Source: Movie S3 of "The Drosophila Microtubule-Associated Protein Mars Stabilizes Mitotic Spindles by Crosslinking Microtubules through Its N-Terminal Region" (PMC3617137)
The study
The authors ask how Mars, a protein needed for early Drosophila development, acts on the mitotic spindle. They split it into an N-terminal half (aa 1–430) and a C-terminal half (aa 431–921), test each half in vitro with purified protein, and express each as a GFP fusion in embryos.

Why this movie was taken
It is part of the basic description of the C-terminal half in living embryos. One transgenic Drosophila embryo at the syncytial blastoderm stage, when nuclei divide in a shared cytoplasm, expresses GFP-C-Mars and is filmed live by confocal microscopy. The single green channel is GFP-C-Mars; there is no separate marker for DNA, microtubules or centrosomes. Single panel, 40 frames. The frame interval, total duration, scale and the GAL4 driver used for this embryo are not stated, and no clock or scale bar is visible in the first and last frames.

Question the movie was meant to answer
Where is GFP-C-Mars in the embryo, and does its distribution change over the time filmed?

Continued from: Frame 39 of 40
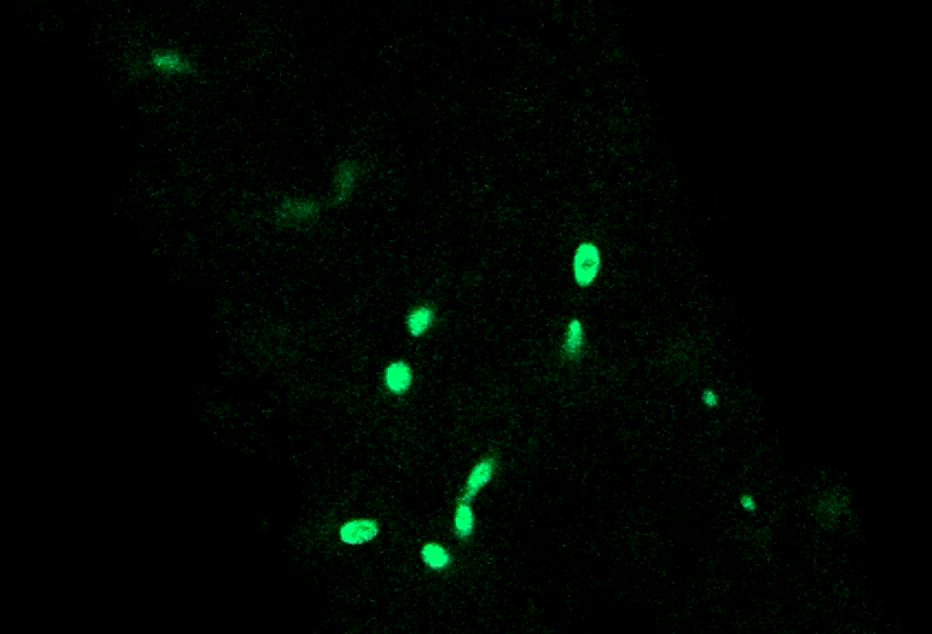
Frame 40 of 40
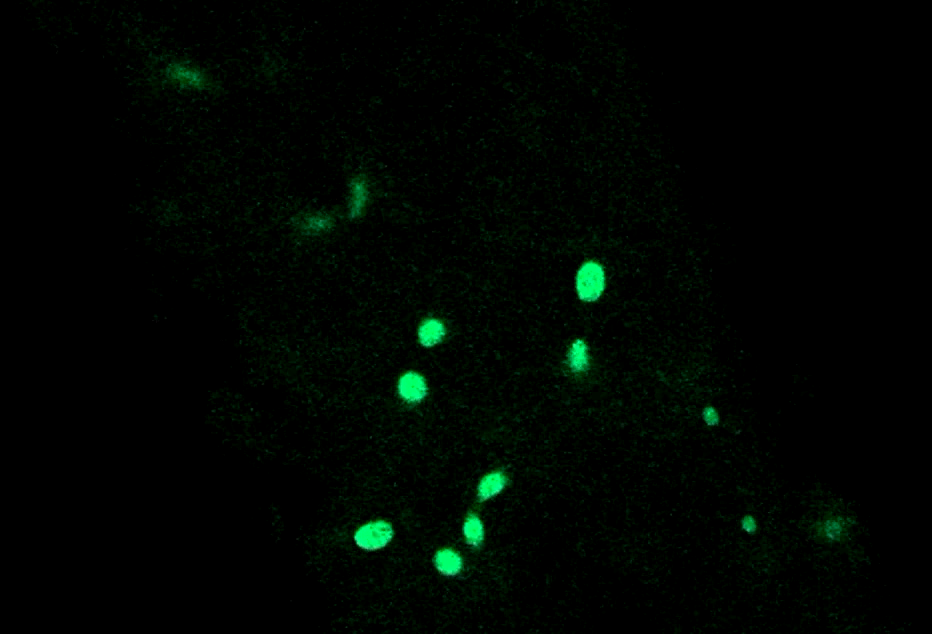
The daughter nuclei are returning to the interphase-like state that opened the movie, with GFP-C-Mars packed inside smooth outlines. The last lower-pair sisters have almost lost the strand between them and have become shorter and plumper, their centres now slightly farther apart, so they are catching up with their neighbours' telophase appearance. The older daughters widen while staying bright, supporting continued import behind resealed envelopes.

The brightest daughter's dark centre has nearly filled in, which weakens my case for a lasting C-Mars-poor region; it may have closed as the nucleus refilled, or left the focal plane.

The outer row's two patches brighten into distinct bodies spaced like young sisters, so this figure has probably divided too. A hazy patch strengthens beside the lower edge spot, perhaps its sister.

Over the cycle, C-Mars goes from nuclear to largely dispersed, then returns first to spindle bodies and then to daughter nuclei. Without microtubule or DNA markers, what holds it in mitosis remains unresolved.

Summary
In the syncytial embryo, nuclei divide in a shared cytoplasm, so mitosis can spread from one nucleus to the next. Times are frame numbers because the interval is unknown.

In frames 1–5, GFP-C-Mars fills round, interphase-like nuclei. Between frames 5 and 7 a lower-pair member and the isolated nucleus dim first; by frames 10–13 the loss reaches the outer row and the cytoplasm brightens, probably as Cdk1 activity spreads and envelopes become leaky. By frame 18, most of the protein has dispersed, and the dim remainder fills blunt ovals without fibres or asters. These become slim spindle-shaped bodies by frame 23, when the isolated figure has already begun to recover.

By frame 28, GFP-C-Mars is returning along these bodies, in roughly the order it left, while the cytoplasm dims. By frame 33, two figures have split into bright sister bodies, probably in late anaphase or telophase, and the innermost row figure has become a faint dumbbell. In frames 38–40 sisters become smooth and rounded, and several widen, consistent with renewed import into daughter nuclei. The outer row lags, and its sisters remain faint.

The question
GFP-C-Mars is nuclear before division (frames 1–7) and largely disperses as the nuclei enter mitosis (10–18). A weak remainder stays in the spindle region (18–23). It then re-concentrates on elongated bodies (24–28), gathers in sister bodies (29–33) and fills daughter nuclei (38–40).

The movie therefore answers clearly that the distribution changes through one division. It answers only partly where the protein sits in mitosis. No bright poles or asters appear, and no clear fibres mark the spindle bodies. The companion movie of GFP-N-Mars shows pole spots, fibres and a dark chromosome band, so the strong spindle labelling seen with the N-terminal half is missing here. That favours C-Mars being mostly released, with some held inside the spindle's membrane remnant. Without DNA or microtubule markers, weak microtubule binding and chromatin binding cannot be excluded, and untagged Mars is presumably present.

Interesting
1. C-Mars returns in roughly the order it left. Each nucleus may run a similarly timed programme after a travelling Cdk1 trigger. I am fairly confident of this for the loss and return of signal, but not for the appearance of sisters: the lower-pair member that dims first shows its pair last of the central figures, probably because of tilt or focus. A Cdk1 sensor with histone-RFP, imaged in z-stacks, could test this.

2. C-Mars returns to the spindle bodies, starting by frame 23, well before rounded daughter nuclei appear. Dephosphorylation at mitotic exit may restore uptake into the spindle compartment, or chromatin binding, ahead of envelope closure; full-length Mars is known to move to decondensing chromosomes [PMC3898610]. The early return is clear; its cause is a guess. Phosphosite mutants, deletion of any nuclear localization signal, and tubulin, histone and nuclear-pore markers could separate these explanations.

3. The nuclei swing back and forth. They drift one way until about frames 9–13, reverse as they pass through mitosis, with the outer row moving farthest, and turn again from frame 34. In other fly embryos nuclei shift together after metaphase and after anaphase [PMC3813724], which fits cell-cycle-linked flow or contraction. I am only moderately sure, because embryo movement or rolling could contribute. Tracking yolk granules and myosin, with and without Rho-kinase inhibition, would test it.

